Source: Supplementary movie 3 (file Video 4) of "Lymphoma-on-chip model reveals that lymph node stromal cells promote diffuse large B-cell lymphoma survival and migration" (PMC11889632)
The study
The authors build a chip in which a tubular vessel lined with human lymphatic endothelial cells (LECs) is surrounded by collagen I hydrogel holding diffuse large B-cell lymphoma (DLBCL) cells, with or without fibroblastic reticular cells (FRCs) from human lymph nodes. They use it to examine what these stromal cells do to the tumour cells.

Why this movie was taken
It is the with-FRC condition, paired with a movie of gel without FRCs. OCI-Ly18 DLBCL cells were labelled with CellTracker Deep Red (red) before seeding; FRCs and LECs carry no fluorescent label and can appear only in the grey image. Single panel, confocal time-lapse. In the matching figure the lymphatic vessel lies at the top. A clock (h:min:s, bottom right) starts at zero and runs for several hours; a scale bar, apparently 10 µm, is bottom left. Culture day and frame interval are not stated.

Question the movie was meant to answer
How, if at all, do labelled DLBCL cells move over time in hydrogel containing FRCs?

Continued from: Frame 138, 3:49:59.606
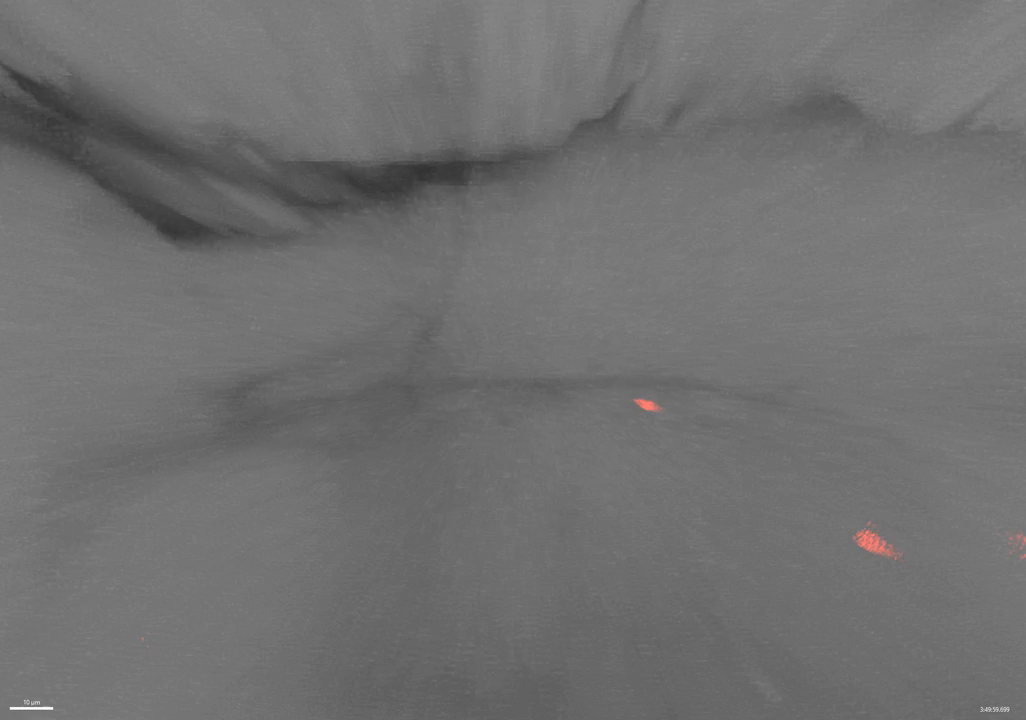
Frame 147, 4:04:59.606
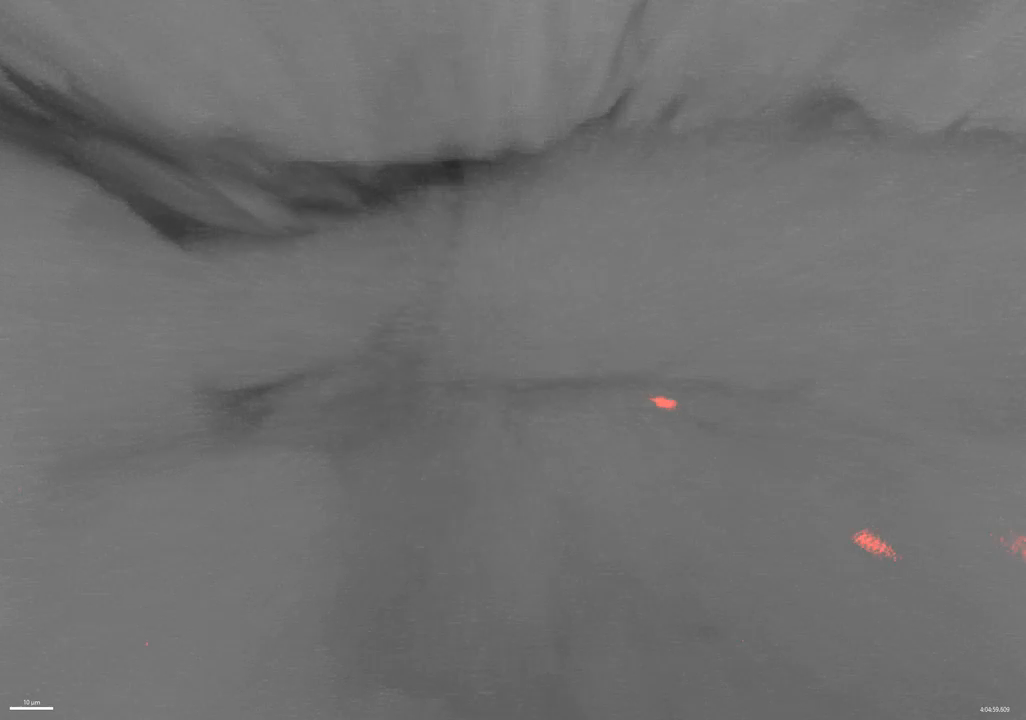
The small labelled DLBCL cell or fragment is still creeping outward beside the probable FRC arm, but it is slowing. It covered about 4 µm in 15 minutes: roughly 2 µm in the first five, 1 µm in the next and barely more than 0.5 µm in the last. It did not round up as it slowed; it stayed 6–7 µm long in view and kept its axis within a few degrees, still slightly tilted to the arm. The neighbouring labelled cell held its place, so the movement is local. Slowing while still elongated resembles the earlier stop-and-go creep, probably weak adhesion or tight collagen limiting each advance.

The arm's outer part now looks straight as its bent continuation fades, and the cell edged slightly toward the vessel rather than along the bend, which weakens my claim that it follows the FRC's curve.

At the trunk-side end a dark angular body sharpened, joined to the strand that runs toward the vessel; it could be a stromal cell body, perhaps an FRC, coming into focus or gathering its cytoplasm. The strand became nearly continuous with the boundary, then broke up and only partly returned. A stable FRC–vessel bridge is therefore unsupported; changing imaged depth explains this at least as well as extension and retraction.

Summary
In this chip, unlabelled stroma forms a scaffold through which DLBCL cells may crawl. Here most labelled cells stayed nearly still, and one small cell or fragment crept beside a branched, probable FRC. The two outer cells shifted inward together, fastest in the first 20 minutes, probably through settling or depth drift. One then faded in place by 2:50; the inner end of the other advanced another 7 µm or so between 0:30 and 1:40, then only about 2 µm, while it lost visible length.

The small cell appeared within the first ten minutes. It moved outward until about 1:40, went back until about 2:35, then outward again, covering roughly 23 µm from 2:50 to 4:05 before slowing. Its net displacement from 0:30 was about 32 µm, mostly at 0.2–0.6 µm per minute while moving, taking the 10 µm bar at face value in a perspective view. Follicular B cells in mouse lymph nodes average about 8 µm per minute (PMC9627044).

The probable FRC changed from a thick trunk with broad arms to a long, straight process running past the cell, though changing depth could contribute. The vessel boundary shifted by only about 3 µm.

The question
The movie answers this partly. In gel containing FRCs, labelled cells moved unequally: one crept slowly, with pauses and reversals, beside a probable FRC arm, while its neighbour stayed almost in place after about 1:40. The frames at 1:40, 2:35 and 4:05 show this best, because the small cell turns and then travels while the neighbour holds position, so drift cannot explain its path. The companion movie without FRCs gives a useful contrast: four labelled cells that can be followed there shifted only about 3–5 µm between 0:30 and 4:05, largely together. That fits FRCs promoting or permitting movement, but it rests on one clearly motile cell in one field.

The tracked version of this field shows the small cell as a body about 10 µm long for much of the movie, so a whole cell only partly rendered here is likelier than a fragment. It also shows dimmer labelled cells hidden here, so stillness cannot be judged for every cell.

None of the labelled cells seen here travelled to the vessel. The movie cannot show whether FRCs guide, carry or restrain the cell: contact in depth is unresolved and FRC identity is inferred.

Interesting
The lymphoma cell reversed near the FRC fork, then advanced beside its straight process. During its return (2:10 to 2:30) the far part of the curved process stayed put, which favours sliding along FRC surfaces over being reeled in; transport by a tether or by gel remains possible. I am fairly sure of the local motion, unsure of its cause. Membrane-labelled FRCs, beads in the collagen, and blocking integrins or CXCR4 would separate these.

The probable FRC arm reached farther in the direction the cell later took (0:30 to 2:50). In other cultures, DLBCL cells make FRCs stretch and contract gels less, and such FRCs express less CCL21 and support less T-cell movement (PMC10313378). Stretching FRCs may here lay down a track or align collagen. Confidence is low to moderate, because depth and contrast changed. Collagen reflection imaging with labelled FRCs, with and without myosin inhibition, would test it.

Dark strands in the vessel-side boundary merged and separated, and a strand between arm and vessel showed briefly at 1:50, then came and went from about 3:00. LECs may reshape, and FRCs may reach toward them. Confidence is low. Separately labelled LECs and FRCs, imaged as full-depth stacks, would show whether contacts form.

